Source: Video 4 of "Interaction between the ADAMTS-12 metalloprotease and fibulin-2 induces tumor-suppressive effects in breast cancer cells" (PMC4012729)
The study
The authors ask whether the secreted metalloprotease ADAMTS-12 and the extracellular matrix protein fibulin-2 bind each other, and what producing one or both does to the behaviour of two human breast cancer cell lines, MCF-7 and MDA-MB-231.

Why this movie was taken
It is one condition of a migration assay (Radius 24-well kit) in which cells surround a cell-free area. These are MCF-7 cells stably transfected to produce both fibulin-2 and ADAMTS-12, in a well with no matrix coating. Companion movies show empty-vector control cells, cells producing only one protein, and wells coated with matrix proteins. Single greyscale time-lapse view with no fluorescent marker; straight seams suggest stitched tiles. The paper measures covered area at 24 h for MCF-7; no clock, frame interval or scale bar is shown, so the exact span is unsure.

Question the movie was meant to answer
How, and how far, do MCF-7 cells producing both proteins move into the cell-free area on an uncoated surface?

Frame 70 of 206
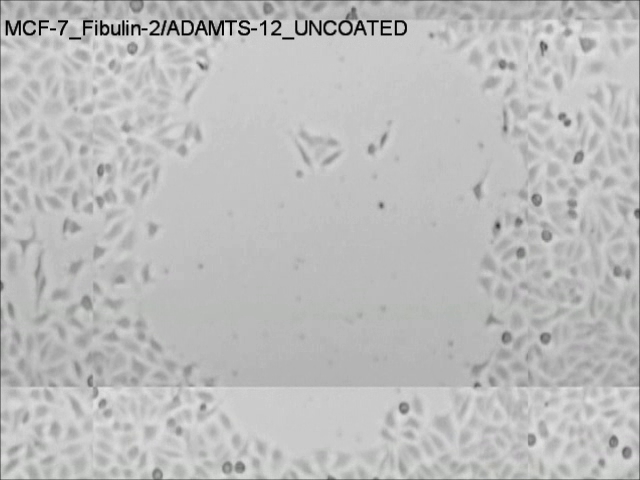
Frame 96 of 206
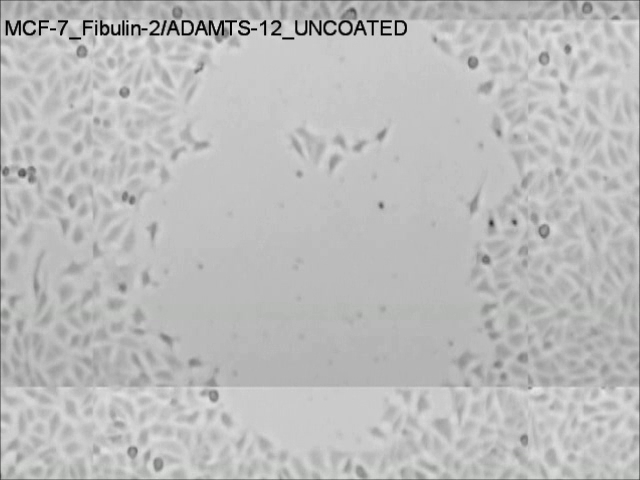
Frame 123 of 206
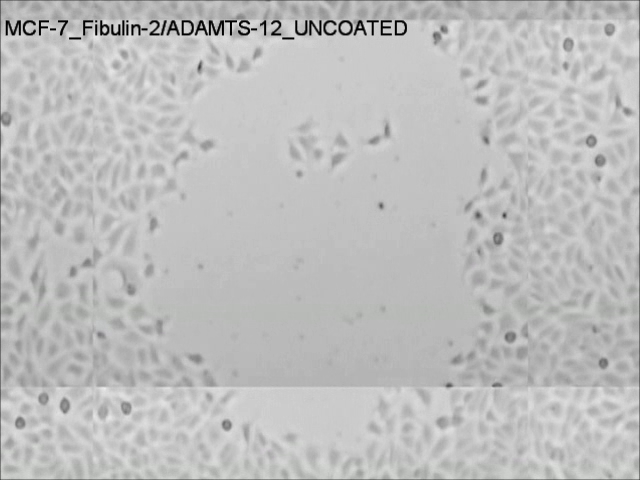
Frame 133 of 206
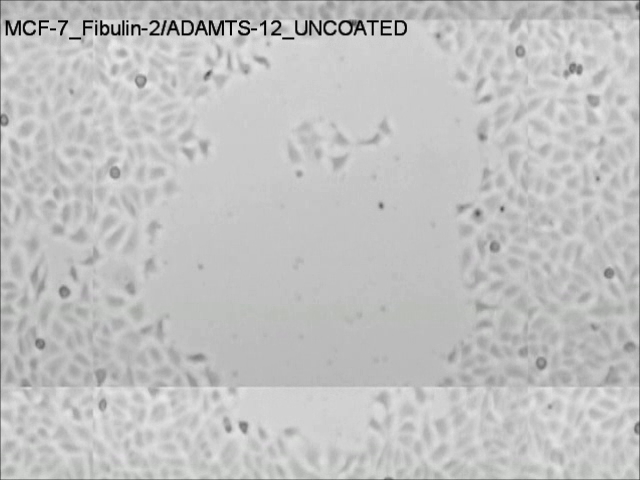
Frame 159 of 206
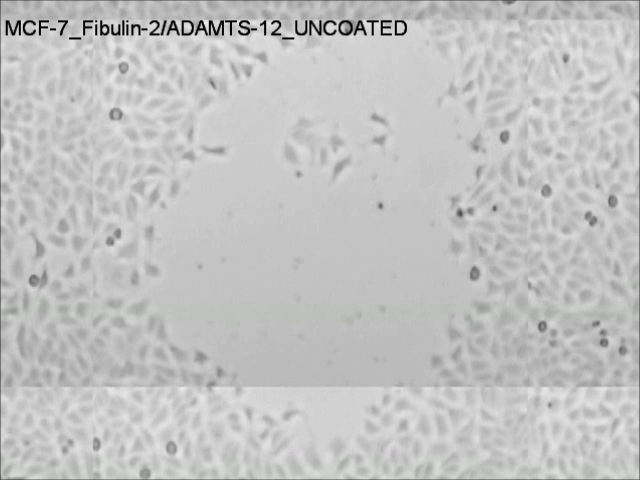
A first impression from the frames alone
A tracer behind the front stops moving inward and drifts back while the margin keeps gaining. Seen: the small dark body moves inward by about one and a half cell lengths between frames 65 and about 164. It then shifts back outward by roughly half a cell length by 193 and stays there, while edge cells ahead of it still point inward and hold the ground gained. Its distance from the larger body also widens (70 to 111), narrows (117 to 146) and widens again (158 to 193). Inference: the layer does not simply translate as a rigid sheet. It stretches and relaxes locally, and the later advance may come from edge cells spreading away from a layer that is no longer following. The narrowing comes before and during rounding of the cell carrying the larger body, so local contractions could contribute. The notes treated both bodies as passively carried inward and did not report the reversal.

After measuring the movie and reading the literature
Debris speck slides backward; the cell layer does not
A dark speck, probably dead-cell debris, rides inward with advancing breast cancer cells and then slips back by nearly a cell width, but the cells around it pause or keep moving inward, so this one speck does not show the layer springing back.

What cannot be tested comes first. There is one body in one movie, no comparable body was confirmed in four companion movies, and without fluorescence or depth the cause of its motion cannot be settled.

The first reader used a small dark body behind the right-hand margin as a tracer and saw it go inward and then back. That motion is real. It travels 27 px inward between frames 66 and 166, then 12 px outward by frame 194, and stays there, while a fixed dirt speck moves 0.1 px during the reversal. The margin in those rows gains about 12 px after frame 168. The changes in distance to the larger body are also as described, with an extra widening at 146-158.

What fails is the use of the body as a tracer of the layer. I painted the body out of each frame and tracked the surrounding texture. In frames 166-196, 0 of 101 patches within 42 px moved as far outward as the body, and only 3 moved outward by 5 px or more. The median was +0.5 px at 10-30 px distance and -4.9 px at 30-42 px, against +12.9 px for the body. Patches overlap and are not independent cells. The test sees motion where there is some: in frames 66-102, 33 of 41 patches moved inward by 5 px or more. By eye, the cells below and left of the body keep their places as it passes. The body had already departed from its neighbours in frames 102-166.

Two results lean the other way. The four nearest patches moved outward by a median 3.9 px, so one carrier cell shifting or reshaping outward remains possible. And the local layer did stop following: -0.6 px in frames 171-201, against -5.9, -4.8 and -1.5 px in the other three sectors. So the reader's idea of local stretching behind an advancing edge is partly right, but the backward relaxation is not seen, and part of the refutation test (neighbours not going back with the body) is met.

The body is probably dead-cell debris, the remnant of a rounded object that shrinks between frames 48 and 78; this is inferred. Contraction by the dividing cell is unlikely, because it divides before the reversal and carries the larger body inward.

The paper reports only covered area. Edge cells outrunning interior cells is already measured for MCF7 (PMC4831833), and follower slowing is known in MDCK sheets (PMC5990758). Only a single instance of debris slip is left as new, which is of low interest.

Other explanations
1. The layer relaxes backward and carries the body (first reader): about 0.05. Against: 0 of 101 masked patches match, medians at 10-30 px +0.5, at 30-42 px -4.9. For: the local layer stops following while the margin gains about 12 px, so some stretching of the outer rows is real; small outward motion at 3-10 px.
2. One carrier cell moves or reshapes outward with the body in or on it: about 0.4, a sub-case of the best explanation. For: small outward motion nearest the body; a large pale cell beside it. Against: no outline can be drawn.
3. Rearward carriage on the upper cell surface: about 0.2, also a sub-case. Known for beads from abstracts only; no direct evidence here.
4. Contraction by the rounding cell that carries the larger body: about 0.03 for the reversal. Against: rounding and division fall at about 146-160, before the reversal, and then the larger body moves inward and the separation widens.
5. Stage, stitching or focus shift: <0.02; the fixed speck stays put.
6. Identity swap between specks: <0.03; followed at short intervals in checks.

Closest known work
Nearest opened: PMC4831833 (passages): MCF7 sheets released from stencils, measured by PIV; velocities are highest at the edges compared with interiors. Same: MCF7, edge rows outpace followers. Differs: outward-spreading clusters, no debris tracer. 
PMC5990758 (opened by passages): MDCK sheets; cells slow down and speed up in waves travelling back from the front, which appear as reversals only in the moving frame, with some negative-velocity regions. Same: a local slowing of followers is expected. Differs: large-scale waves in division-blocked cells; here no layer reversal was measured. 
Not opened, abstracts only: PMC5299216 (bead on a lamellipodium surface carried rearward); PMC5712531 (epithelial cells engulf dead neighbours). 
Left as new: only the single instance in these cells.

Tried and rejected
Stage drift (fixed speck). Rounding-cell contraction (timing and direction). Backward movement of the layer (flow; block matching; body-masked patches). Unmasked patches within 10 px of the body, which moved +5 to +11 px, were replaced by the masked test because their templates contained the body. The claim that a 10 px slip is common is not used as evidence: 18 of 60 windows reach it in this movie, but many detections are rounded or dividing cells. Repeat in other movies: hits viewed were not comparable, so not counted either way.

